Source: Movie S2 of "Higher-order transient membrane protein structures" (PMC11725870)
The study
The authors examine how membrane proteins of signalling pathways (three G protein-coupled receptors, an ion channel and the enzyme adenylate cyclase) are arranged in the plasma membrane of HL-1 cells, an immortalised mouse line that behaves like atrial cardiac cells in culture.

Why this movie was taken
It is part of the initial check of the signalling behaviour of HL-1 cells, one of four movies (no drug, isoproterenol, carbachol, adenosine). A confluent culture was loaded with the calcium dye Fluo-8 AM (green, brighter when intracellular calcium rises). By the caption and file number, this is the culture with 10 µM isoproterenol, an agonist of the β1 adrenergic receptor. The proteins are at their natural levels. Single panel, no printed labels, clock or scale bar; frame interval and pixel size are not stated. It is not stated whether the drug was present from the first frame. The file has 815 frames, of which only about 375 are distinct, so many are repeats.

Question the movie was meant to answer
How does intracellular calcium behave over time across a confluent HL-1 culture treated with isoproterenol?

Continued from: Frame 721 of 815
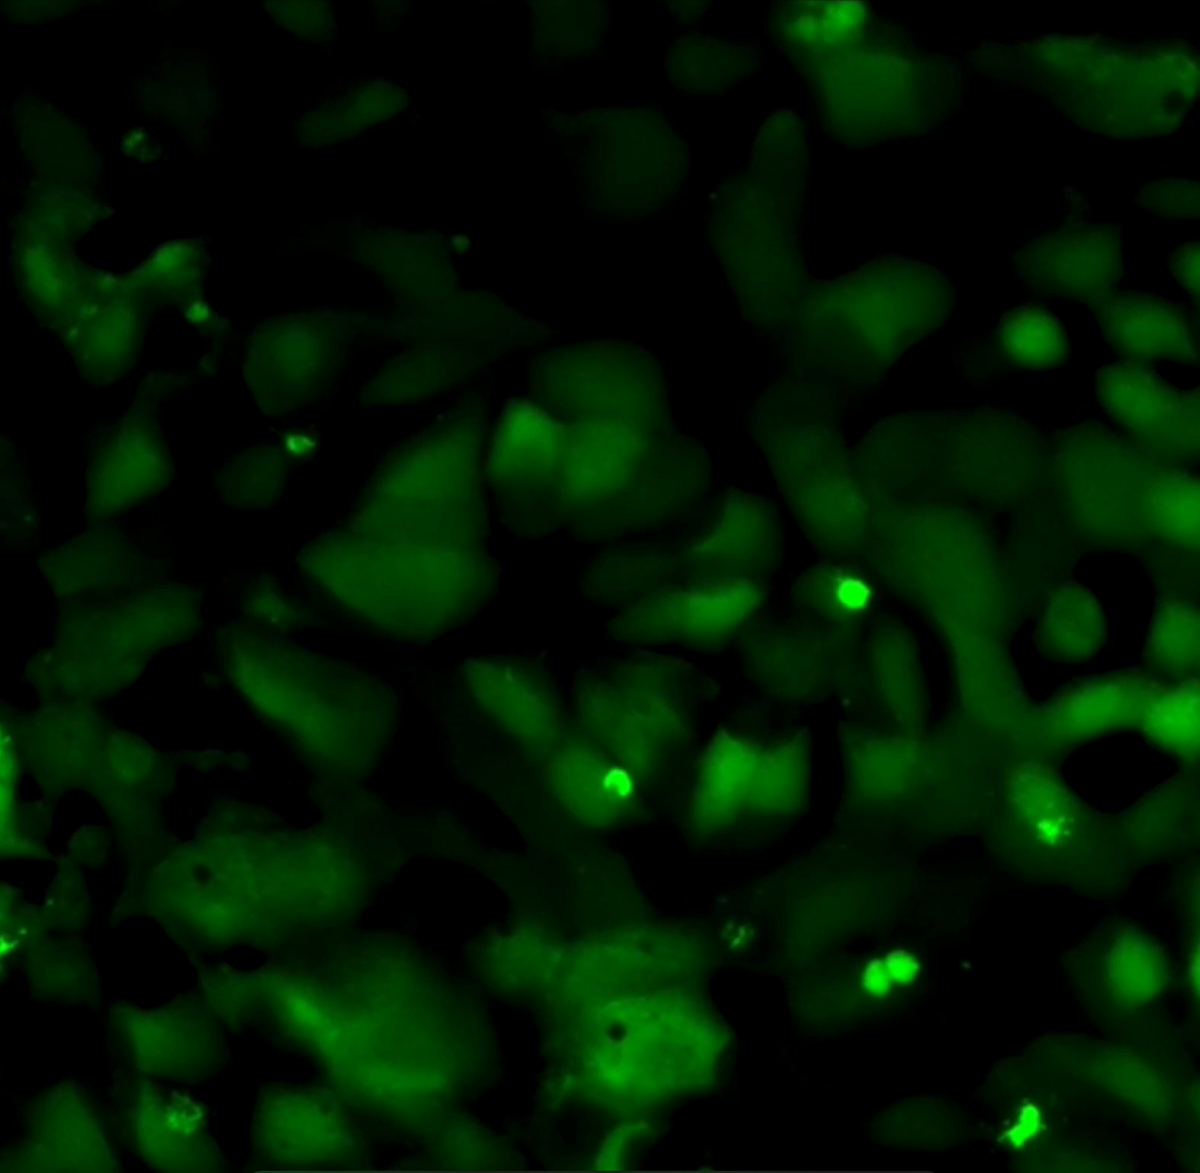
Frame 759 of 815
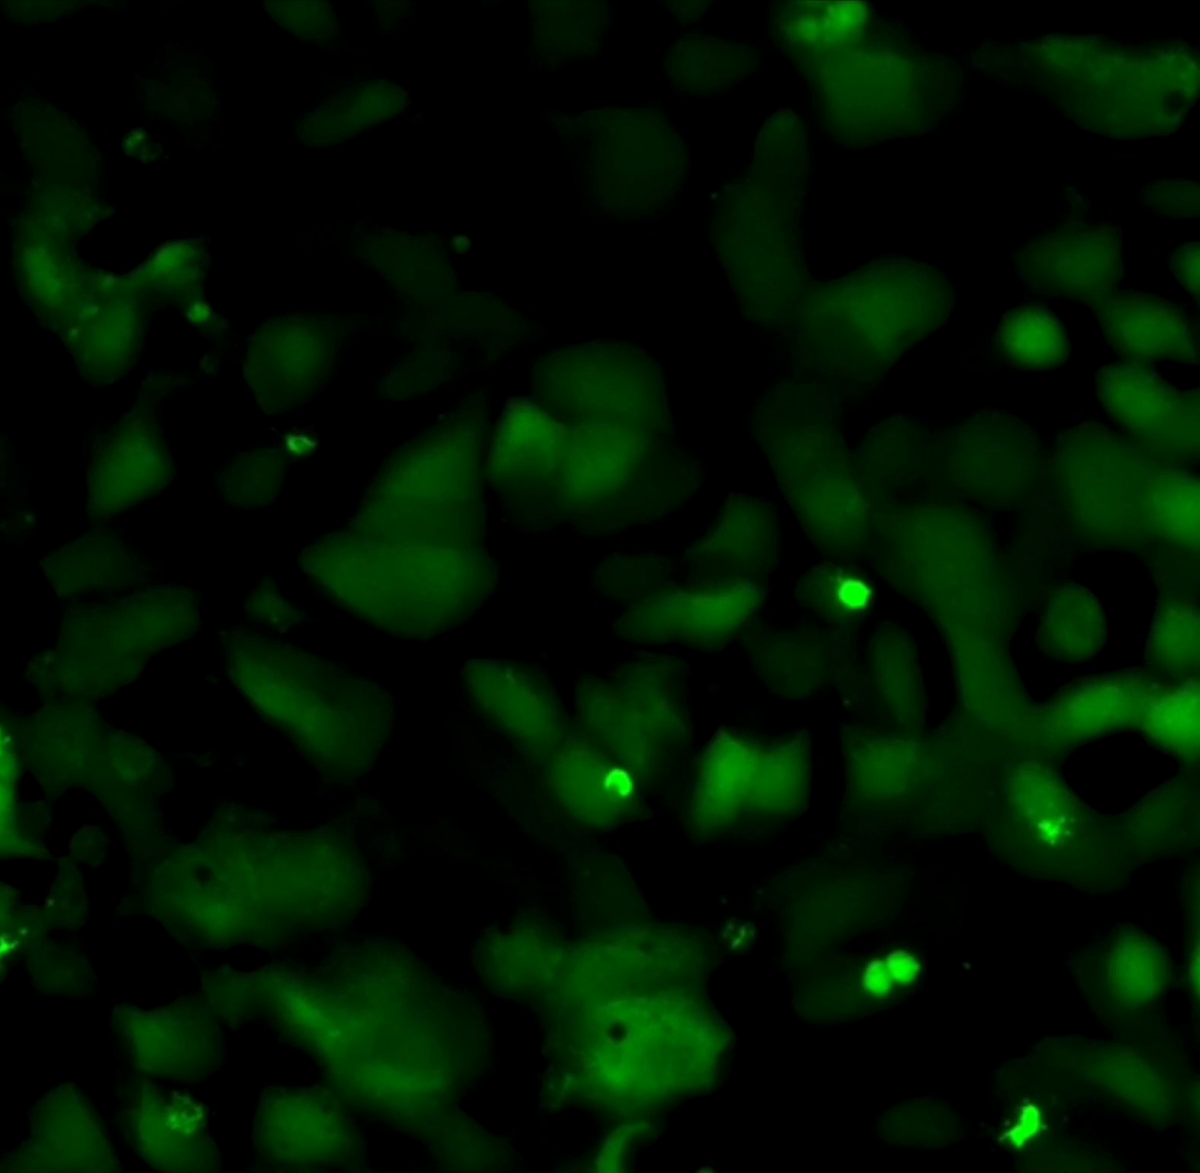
The sheet clears its eleventh calcium rise and does not fire again. The fall halts briefly near frames 721 to 727, but some cells brighten while others dim as focus shifts slightly, so this is not a calcium release. Fluo-8 signal then falls gradually. The thin layer beneath the central cluster fades to near-black, as does the thin strand linking it to the vacuole-bearing cell on its left. The thick cell bodies dim as well, the large thick one markedly. SERCA and the sodium-calcium exchanger are probably lowering cytosolic calcium in all these cells in parallel.

The broad patch to the right of the cluster again separates into two rounded islands, much as it did after the tenth beat. Because the same islands return late in decay, they mark fixed structures, most likely nuclei, where calcium outlasts the cytosolic fall.

About 65 frames have passed since the upstroke began, so the former 50 to 60 frame pace has not returned. The last interval was about 80, so this silence is not yet a second pause.

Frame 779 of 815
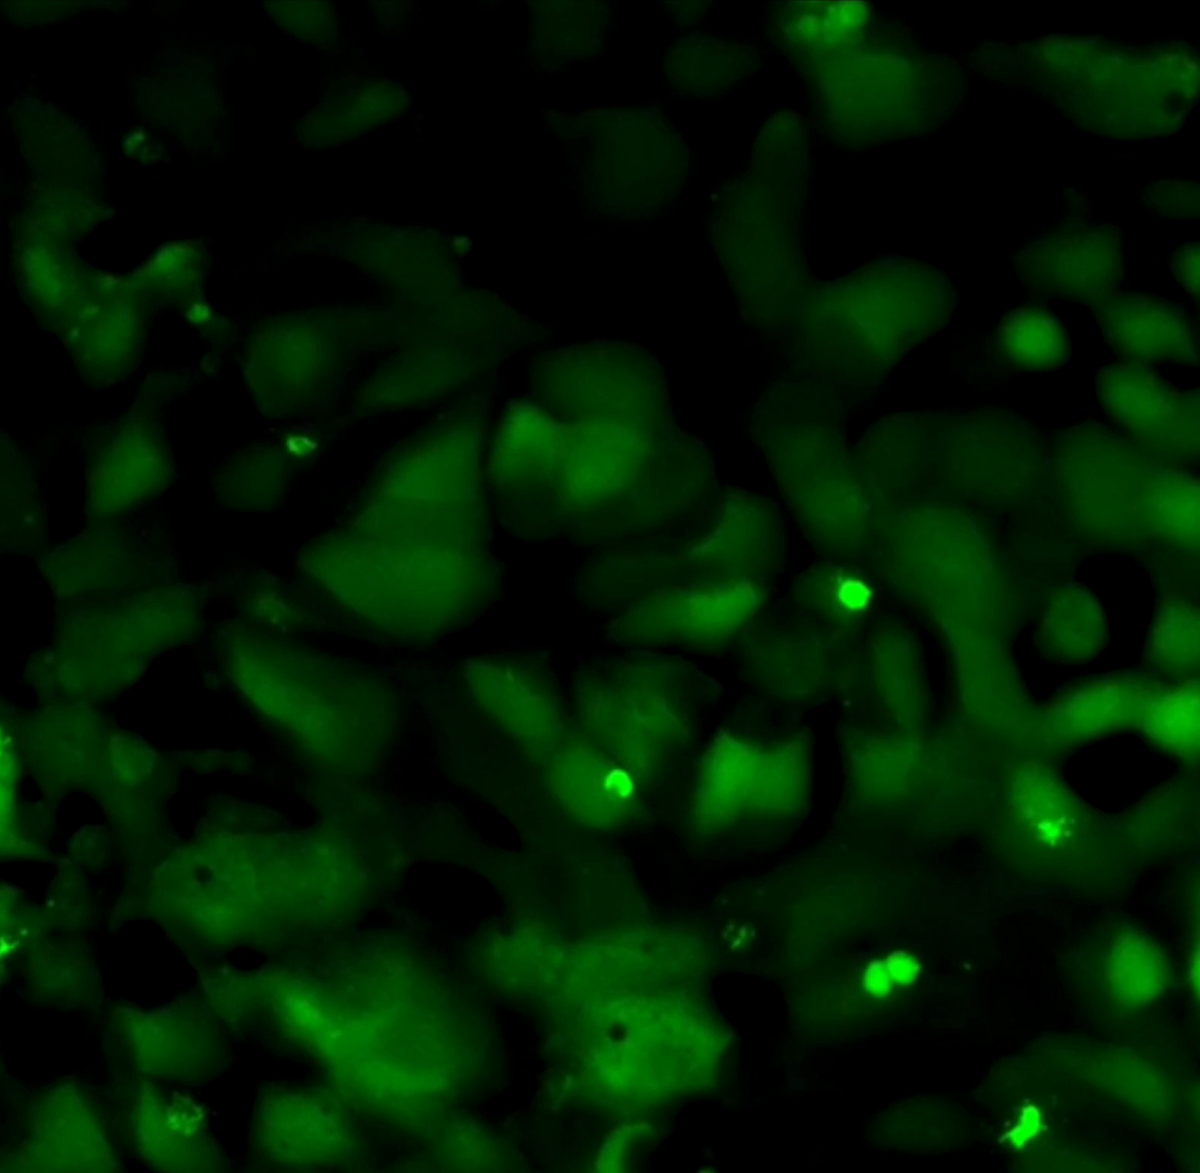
The sheet fires a twelfth calcium rise, and excitation again enters from the corner beyond the large thick cell. After a last quiet stretch, that cell and the vacuole-bearing cell above it gain Fluo-8 signal by frame 769, along with a thin margin beside the latter. The thin layer beneath the central cluster and the spread cells above stay dim through frame 773, brighten by 775, and the diagonally opposite side follows by 777.

The thick cell's oblique ridge sharpens as its neighbours brighten, while debris elsewhere keeps its appearance, so cytoplasm rising ahead of the nucleus explains the ridge better than focus drift. Three waves in a row from this corner favour a pacemaker site in or beyond it, with gap junctions carrying excitation onward. Frames 769 to 773 are repeats of one image, so the delay cannot be turned into a speed.

The interval is about 76 frames, close to the previous one and longer than the early pace, but still shorter than the usual interval in the untreated culture. Isoproterenol may therefore still be acting on the pacemaker, if the two movies play at the same rate.

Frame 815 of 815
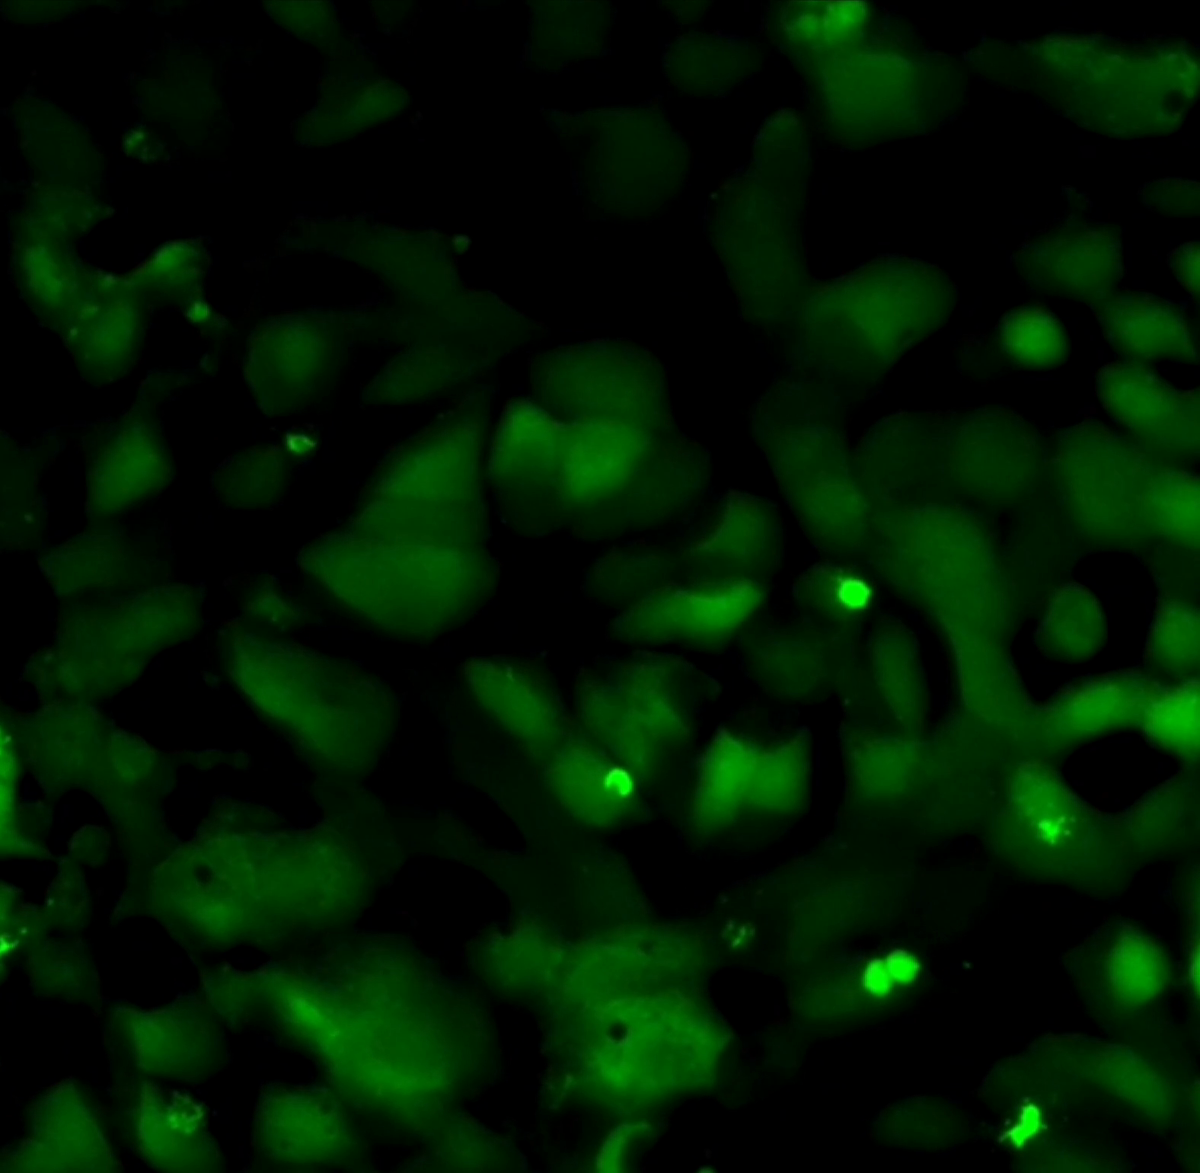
The sheet completes its twelfth calcium rise, clears part of it, and the movie ends before another beat. The cells farthest from the entry corner are at their peak near frame 783. Fluo-8 signal then falls gradually everywhere, as expected while SERCA and the sodium-calcium exchanger remove calcium, but the thin layer beneath the central cluster is still visible at the end. Only about 45 frames have passed since the upstroke began, so this silence says nothing about the next interval.

The oblique ridge in the large thick cell blurs by about frame 797, as after earlier beats. Its cytoplasm is clearing while its nucleus holds calcium longer, so the contrast between them disappears; a small focus change from relaxation may add to this.

Overall, the culture showed twelve transients, each a wave: nine 50 to 60 frames apart crossing from one side, then a long pause and three slower ones from one corner. The cells are excitable and well coupled, but the source that drives them can fail and be replaced. The early pace is about twice that of the untreated culture, as expected for isoproterenol.

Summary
HL-1 cells fire spontaneously. Calcium entering during the action potential probably triggers sarcoplasmic reticulum release, then SERCA and the sodium-calcium exchanger remove it, while gap junctions share the excitation. Fluo-8 shows only the resulting calcium; the channels, pumps and cAMP are inferred.

The sheet produced twelve transients, each a short rise and a slow fall. Upstrokes begin near frames 33, 87, 143, 198, 257, 309, 367, 423 and 479, about 52 to 59 frames apart. Calcium signal then declined without a beat until about frame 615, roughly 136 frames. Two more beats began near 693 and 769, so the early pace had not returned.

Each rise crosses the field as a wave, taking two or three successive images. The first nine advance from the side holding the large thick and brightest vacuole-bearing cells; the last three run obliquely from one corner. Thick cells take part in every beat; thin cells only show a larger proportional change. In most cells the nucleus lags behind the cytoplasm.

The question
The movie largely answers the question: calcium in the treated culture oscillates in repeated waves rather than staying constantly raised. Frame 205 shows a wave nearly across, frame 625 the end of the tenth upstroke, and frame 409 recovery. Compact cells at one edge and cells at the far side respond weakly.

The untreated culture of the same study mostly beats every 105 to 126 frames and its signal falls about half as fast per frame. The treated culture therefore beats about twice as fast, in line with the published caption's statement that isoproterenol accelerates the oscillations. This assumes equal playback rates. With one culture per condition shown, no time base and unknown drug timing, the size of the effect and the rate in beats per minute remain open. Even the slower late beats are closer together than most untreated ones.

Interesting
First, after the pause the wave came from a different direction and at a slower pace. The early source may have failed and a slower one taken over, or conduction from it may have been blocked. I am sure of the pause and fairly sure of the changed route, but not of the cause; focus also shifted between about frames 593 and 611, so a disturbance is possible, and the untreated culture also has one lengthened interval. In other HL-1 cultures natural pacemakers lie at the monolayer edge (PMC3938655). Voltage-dye imaging of a wider field, with timed drug addition, could locate both sources.

Second, calcium rises first around a rounded centre that gains less and holds its gain longer, beat after beat. This is probably the nucleus filling and emptying by diffusion, as in stem-cell-derived heart cells (PMC6466844). Confidence is good for the pattern, moderate for the identity without a nuclear stain. A DNA dye and confocal line scans would settle it and show whether faster beating keeps nuclear calcium raised.

Third, the brightest vacuole-bearing cell loses about half of its signal between frame 205 and the end, while several other thick cells lose about a quarter to a third. The decline starts near frame 260, well before the pause and the focus shift. It may be leaking dye or lowering its resting calcium. The dimming is clear; its cause is not. A ratiometric calcium dye and a membrane-integrity dye could separate these.

